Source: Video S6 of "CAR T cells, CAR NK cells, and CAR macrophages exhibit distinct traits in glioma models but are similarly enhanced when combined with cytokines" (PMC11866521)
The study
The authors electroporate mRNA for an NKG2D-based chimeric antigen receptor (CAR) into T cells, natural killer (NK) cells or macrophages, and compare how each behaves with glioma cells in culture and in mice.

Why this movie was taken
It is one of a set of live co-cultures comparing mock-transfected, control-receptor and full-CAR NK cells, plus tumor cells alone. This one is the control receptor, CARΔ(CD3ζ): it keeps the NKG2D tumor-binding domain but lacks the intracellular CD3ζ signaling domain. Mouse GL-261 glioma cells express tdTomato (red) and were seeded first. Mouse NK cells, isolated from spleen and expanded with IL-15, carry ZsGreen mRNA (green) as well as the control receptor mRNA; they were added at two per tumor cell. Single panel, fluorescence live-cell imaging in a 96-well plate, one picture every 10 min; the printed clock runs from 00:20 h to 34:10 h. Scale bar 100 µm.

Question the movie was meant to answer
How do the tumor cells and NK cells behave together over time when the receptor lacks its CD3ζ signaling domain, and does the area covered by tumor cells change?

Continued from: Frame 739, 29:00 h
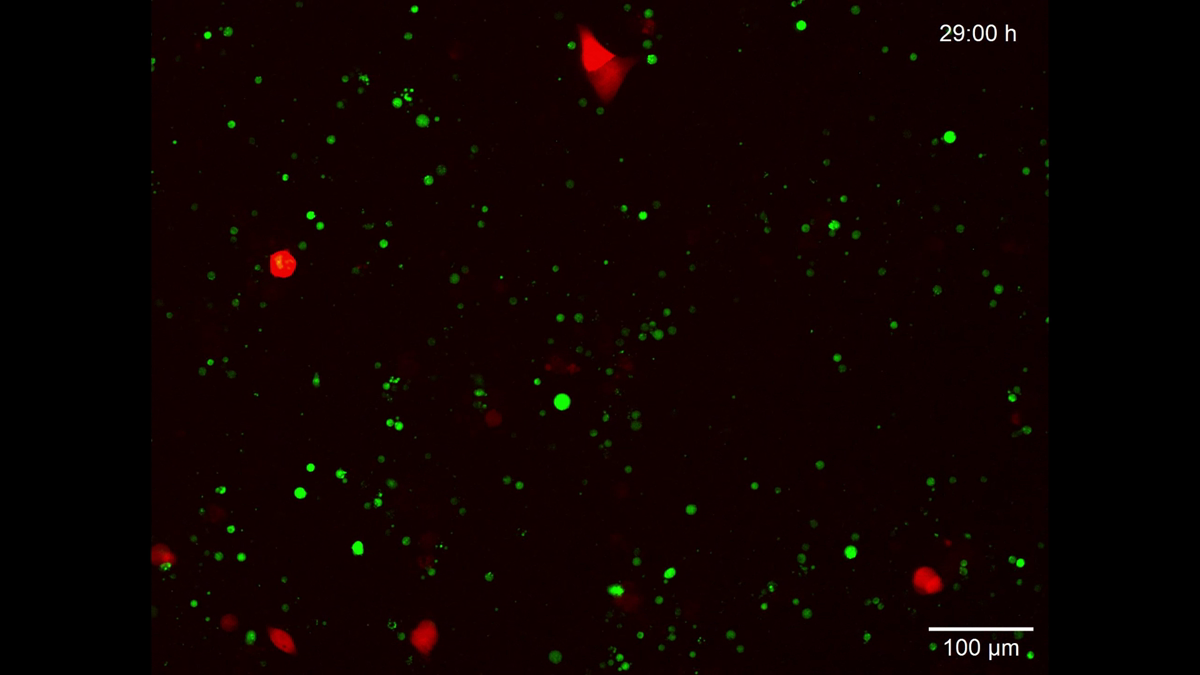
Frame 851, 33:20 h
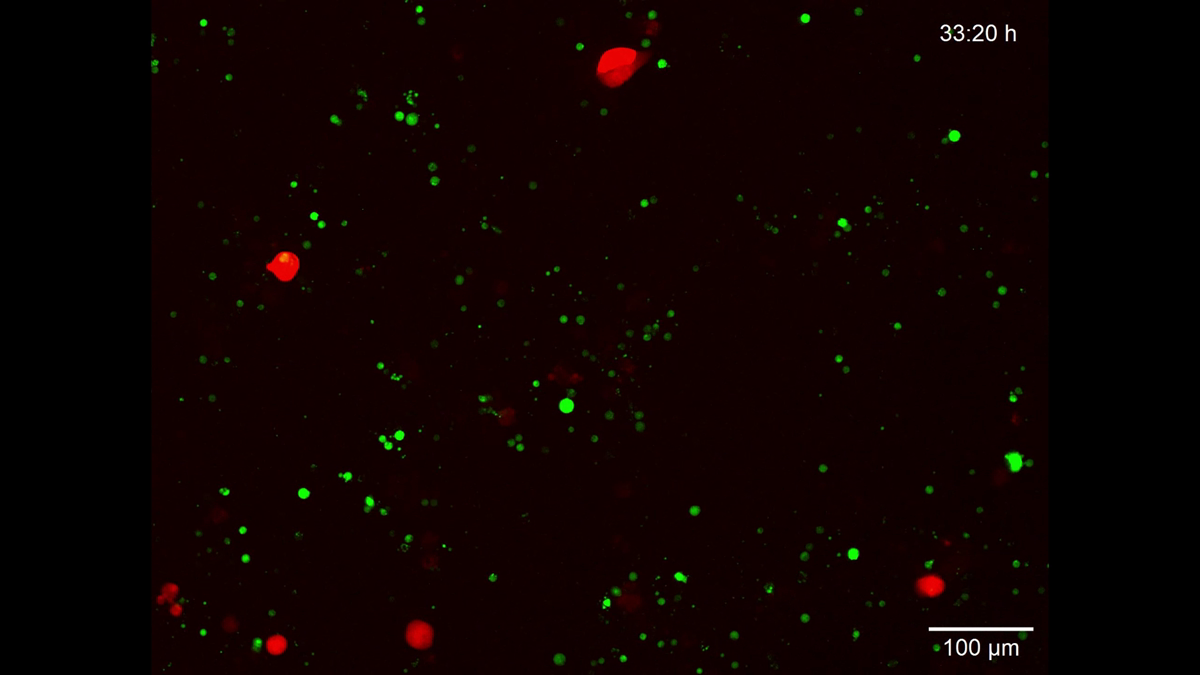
The surviving glioma cells contract, with no clear sign of a renewed NK assault. The top pair extends a longer arm through 31:20, then pulls it in by 31:40 and becomes a compact body, still divided by a sharp border and with no NK signal over it; since it has recovered from rounding before, this may be another shape cycle. The lower-left spindle shortens with NK cells touching it at 30:00, rounds by 30:30 and stays round, with an NK cell nearby, so its recovery has stalled.

A left-edge glioma cell, touched by an NK cell at 29:00, splits into lobes and is a cluster of small bodies by 33:20. This suggests apoptosis, possibly NK-triggered, although NK contact is not sustained. The swollen left-hand cell regrows a knob while keeping tdTomato, hinting at residual cortical activity.

Most NK cells stay round, but one bright cell appears to crawl over 100 µm between 29:40 and 31:10 and joins other NK cells rather than a tumor cell. Motility persists in a few; targets are now sparse.

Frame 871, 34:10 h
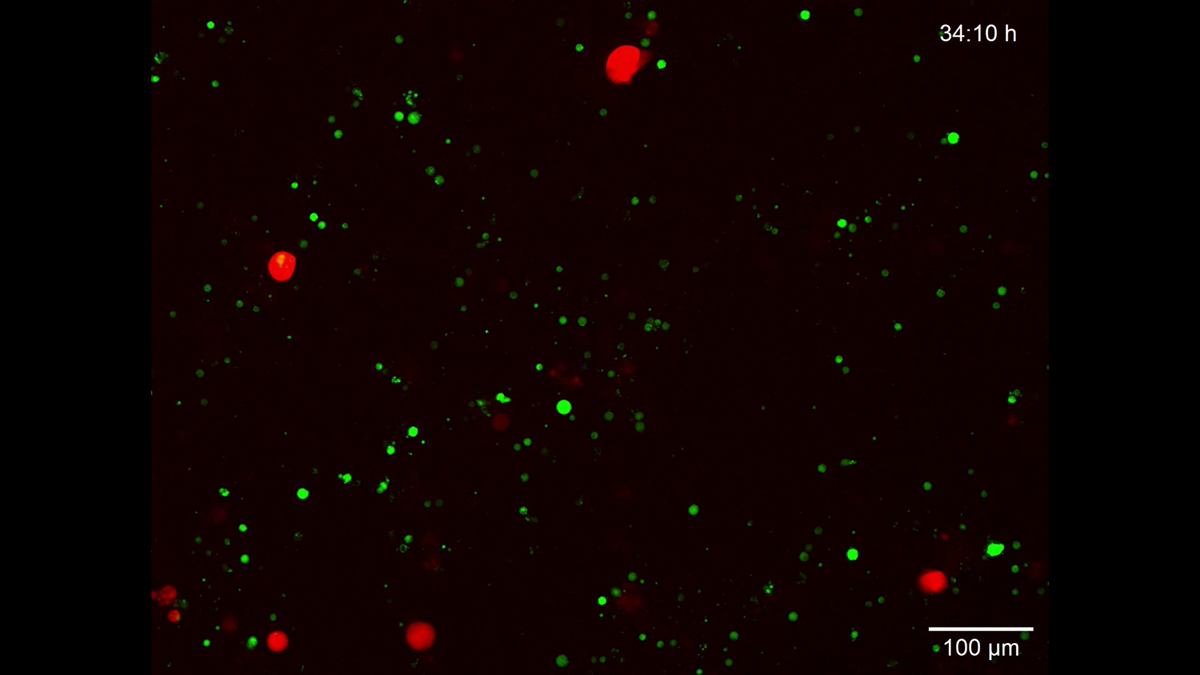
A few NK cells still patrol at the end, but they find almost nothing to kill. One bright cell appears to crawl about 240 µm from the lower middle to NK debris beside a dim tumor remnant at mid-field, near 5 µm/min and typical of motile lymphocytes. Another, near the right edge, moves roughly 85 µm while changing shape. Both must keep working actin machinery, so scarce targets as well as NK decline probably limit late killing.

The top tumor pair stays compact without re-spreading, and its bright part now covers much of the dimmer one, which supports two overlapping cells. The swollen left-hand cell retracts its knob by 33:40 and keeps its tdTomato and internal NK spots. The lower-left spindle remains round.

Overall, tumor-covered area ends near 7% of its starting value, though rounding, drift and lysis all contributed. In the sister wells, tumor cells alone spread to more than twice their starting area, while mock NK cells leave about 1% and full-CAR NK cells about 5%. NK cells therefore clear glioma without CD3ζ and without any added receptor, probably through their native receptors.

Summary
NK cells test glioma cells by contact, and enough activating signal triggers killing, probably by perforin and granzymes. At 00:20 many GL-261 cells are spread, though others are already round. Between 00:30 and 02:10, NK-contacted cells retract, round up and bleb; few well-spread cells remain, yet tumor-covered area is still about 74% of the start. Holdouts mostly give way later (the upper-left sheet from 02:20, the last of the flat pair at 04:20), so much resistance is delay. Many hit cells pass from blebs to smooth spheres that keep tdTomato, in some cases for hours. Covered area falls most steeply from 03:20 (64%) to 05:00 (37%), reaching about 18% by 08:20, as bodies burst, drift or detach. One lower-middle cell contracts at 04:40, 06:50 and 11:30 and re-spreads by 06:40, 10:40 and 16:00, before a last collapse at 18:20. NK cells round up from about 8 h and most are round by 16:00, although a few still crawl at the end. The top survivors spread by 24:40, contract again between 31:20 and 31:40, and are compact at 34:10 among a handful of bright bodies.

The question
Largely answered. NK cells with the CD3ζ-less receptor engage glioma cells, and tumor-covered area falls to about 37% by 05:00, 10% by 16:00 and 7% by 34:10, with only brief late re-spreading. In the tumor-alone well, area instead grows to about 2.4 times the start, so plain culture or imaging stress does not explain the loss. Mock NK cells leave 17% at 05:00 and about 1% at the end; full-CAR NK cells leave 29% and about 5%. Killing therefore needs neither CD3ζ nor the added receptor, as the authors also report, and native NK receptors are the likeliest drivers. The authors find that killing across cell lines is inversely related to MHC class I, and not to RAE-1, which suggests missing-self recognition as well as NKG2D. These are single fields with unequal numbers of visible NK cells (more in the mock well, fewer in the full-CAR well), so small differences between wells mean little without replicates. With no death marker, area loss also includes rounding and drift.

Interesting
1. One glioma cell, followed in successive pictures from 04:30 to 20:20, re-spreads after three NK-associated collapses before a fourth appears lethal. This fits repair of sublethal damage: in cytotoxic T cell attacks, damage fades with a half-life near one hour, and closely spaced hits kill (PMC8410835). Confidence is fairly good for the shape history, moderate for the mechanism. Test with single-cell tracking, calcium and caspase reporters, and perforin-deficient NK cells.

2. Many hit cells bleb, then become smooth spheres that retain tdTomato; some small spheres may be shed fragments. Two end by losing signal in place, a large one at 06:00-06:10 leaving a dim remnant and one from 18:00 to 18:40 under an NK cell, while others visibly drift. This may be slow swelling after apoptosis or gasdermin-dependent lysis; the shape sequence is fairly sure, the mechanism is not. Test with annexin V and a membrane-impermeant DNA dye, plus caspase inhibition or gasdermin-E knockout.

3. NK signal lies within a swollen tumor cell's outline from 16:40, shifts position inside it for hours and is spotted by 29:00. It could be cell-in-cell entry and degradation, or an NK cell and then debris on top; confidence is low. NK cells round up on the same schedule in the mock and full-CAR wells, so their decline is probably a culture effect. Test with confocal z-stacks, a lysosome dye and an NK viability dye, with and without added IL-15.

